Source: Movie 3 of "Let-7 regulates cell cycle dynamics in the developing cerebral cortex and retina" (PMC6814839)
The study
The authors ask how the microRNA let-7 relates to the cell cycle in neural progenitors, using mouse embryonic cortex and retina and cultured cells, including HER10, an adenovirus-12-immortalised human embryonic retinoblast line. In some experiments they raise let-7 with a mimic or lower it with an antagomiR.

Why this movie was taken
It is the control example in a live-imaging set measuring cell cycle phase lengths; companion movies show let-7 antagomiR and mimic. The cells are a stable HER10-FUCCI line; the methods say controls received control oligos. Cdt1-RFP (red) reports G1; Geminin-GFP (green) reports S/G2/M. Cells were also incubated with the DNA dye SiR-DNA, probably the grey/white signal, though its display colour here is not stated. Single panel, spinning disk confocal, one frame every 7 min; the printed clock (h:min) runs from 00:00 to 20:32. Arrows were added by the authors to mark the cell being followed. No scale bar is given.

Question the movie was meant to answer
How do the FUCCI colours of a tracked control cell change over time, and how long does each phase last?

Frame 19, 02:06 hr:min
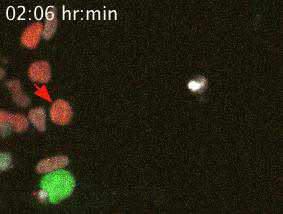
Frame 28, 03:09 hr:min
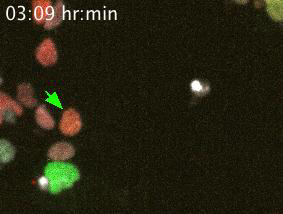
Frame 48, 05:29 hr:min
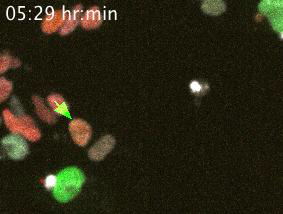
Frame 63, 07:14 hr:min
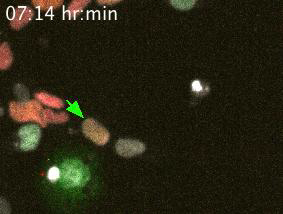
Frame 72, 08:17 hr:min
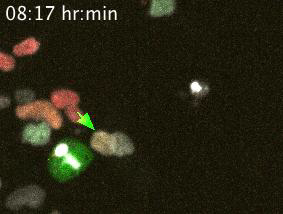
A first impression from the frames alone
Geminin rises about 3 h before Cdt1 falls or DNA signal climbs. Seen: in the marked cell Geminin rises from about 01:45, Cdt1 holds until about 04:50, and dye signal begins to climb at about the same time as Cdt1 falls. The upper-left and bright cells also stay mixed for many hours. Known: Geminin reporter reads APC/C-Cdh1 inactivation and the original Cdt1 reporter reads S-phase SCF-Skp2 activity. Some overlap is expected, but a 3 h interval is long. Inference: APC/C may switch off well before replication starts, perhaps because E1A weakens Rb control and E2F targets come up early. If so, the authors' arrow change (02:20) marks APC/C inactivation and puts pre-replication time into S/G2/M. let-7 targets could lengthen or shorten this gap without changing S phase.

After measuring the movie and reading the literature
Green S-phase marker rises hours before red falls
In 11 of 12 selected virus-immortalised retinal cells that could be read, the green "S-phase" reporter began to build up before the red "G1" reporter started to fall, by 1 to 4 hours where both times could be measured, but the movies' DNA dye cannot say when DNA copying begins inside that gap.

The test that would settle this, PCNA foci or EdU together with FUCCI, is not in these movies and could not be run. What can be seen is the order of the two colours.

The marked control retinoblast turns green well before it stops being red. With the grey DNA dye removed from both colours, Geminin leaves baseline at about 0.8-1.2 h and Cdt1 stays flat until 4.5 h (4.3-4.7), a gap near 3.5 h. Red neighbours in the same frames show no green rise until after 3 h, so bleed-through, dye loading and display gain do not explain it. Cdt1 then needs about five hours to clear.

I fitted 14 tracks in three FUCCI movies, chosen because they changed colour. Twelve were usable and Geminin came first in 11. Seven had both times inside the track, with gaps of 1.0 to 3.9 h, at least 2.9 h in five. One cell speaks against it: the marked cell of the antagomiR movie, whose Cdt1 is already falling as Geminin rises. The two dimmest complete cells have the shortest gaps, so reporter level may matter. The sample cannot compare let-7 conditions.

The claim that DNA signal climbs with the Cdt1 fall is not established. In the marked cell the fitted dye onset moves between 1.4 and 5.1 h with method. Three hours after Geminin onset, dye is flat in 4 of 8 tracks and raised in 4 of 8; at the Cdt1 fall it is already raised in 5 of 7. Replication has often probably begun before red falls, while some cells may have a real pre-replication interval of unknown length.

The reporters read different ligases, APC/C-Cdh1 and SCF-Skp2, so some lag of red is expected. I put a mix of lag and real gap at 0.6 and a mostly pre-replication gap at 0.25. The link to E1A and Rb is untested.

The paper plots this cell in Fig. 9B, calls the yellow stage short and treats green onset as S-phase entry; the supplement has no FUCCI onset check. In this cell, mixed colour lasts about 7 h from the authors' own onset, out of 17.1 h scored. The "S/G2/M" measure therefore starts at a green-visibility threshold and not at a demonstrated start of replication.

The kind of finding is known: EdU with an APC/C sensor gave about 1 h from APC/C inactivation to DNA synthesis normally and at least 6 h under CDK4/6 inhibition. What is left as new is the long overlap in this cell line.

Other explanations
1. Mostly a real gap: APC/C off 2-4 h before replication (first reader). For: flat dye at 3 h in 4 of 8 tracks, clearest in Movie 4 tr42 and tr84. Against: raised dye at 3 h in 4 of 8, including the marked cell (1.17); marked cell's dye x area fits onset at 1.0-2.5 h. Likelihood 0.25. E1A/Rb as cause is untested (no Rb-positive line).
2. S phase starts at Geminin onset; Cdt1 and dye only lag. For: the 4 of 8 with early dye rise; slow Cdt1 clearance. Against: the 4 of 8 flat tracks. About 0.12 as the full account.
3. Bleed-through, dye addition or display scaling. Against: red neighbours show no early green rise. Under 0.03 for the marked cell.
4. Reporter level: bright reporters saturate the ligases or cross the visible threshold earlier. For: of the 7 complete tracks the two dimmest (tr57, tr26; Cdt1 maximum 40 and 35) have the two shortest gaps. Against: dim tr98 (maximum 42) has at least 3.4 h. Both dimmest are in the mimic movie. A likely contributor, not excluded.
5. G1-delayed or arrested cell. Possible for tr70, whose Cdt1 fall is never seen; excluded for the marked cell, which divides.

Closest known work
Nearest: PMC7576148 (opened). APC/C-degron imaging plus EdU: DNA synthesis follows APC/C-Cdh1 inactivation by about 1 h with CDK4/6 activity and at least 6 h under CDK4/6 inhibition. Same: a variable APC/C-off to S-phase gap, measured better than here. Different: other cell lines, drug-induced, no Cdt1 lag. Left as new: only that FUCCI overlap of hours occurs in HER10, without a replication marker.
PMC10958192 (opened), PMC13705591 (opened): Fucci(SA) Cdt1 reads SCF-Skp2, Fucci(CA) reads CUL4-Ddb1 and falls rapidly at G1/S; explains why colours need not switch together.
PMC11219882 (opened), PMC11564245 (opened): PIP-FUCCI loses its Cdt1 reporter in under 30 min at S start, EdU-validated in the former; the latter says available reporters do not precisely mark all transitions.
PMC3083515 (opened): geminin persists through G1 of mouse pluripotent cells; different mechanism.
PMC7999910 (opened): pocket-protein and Cdh1 inactivation cooperate for S entry; no interval found in the passages read.
The original PIP-FUCCI paper (2018) was not found.

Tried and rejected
Dye as a replication clock: onset in the marked cell moved from 1.4 to 5.1 h with method and window, so it does not date S phase. Correction to my first draft: main tr88 was cited as holding Cdt1 high to the end, but its trace jumps to a neighbour near 18.4 h and Cdt1 sags before that; it is now unusable. The draft also named only the two flat-dye tracks; the full count is 4 of 8. Other against or uninformative traces: Movie 4 marked cell (no gap), dim main tr22 and Movie 5 tr39, whose Cdt1 falls with low, nearly flat Geminin already present (not fitted). Automatic track main tr2 jumped near 10 h and was replaced; Movie 4 marked cell was redone with arrow waypoints after a swap. Gap length by condition: too few complete cells. PMC6300091 was an unrelated paper.

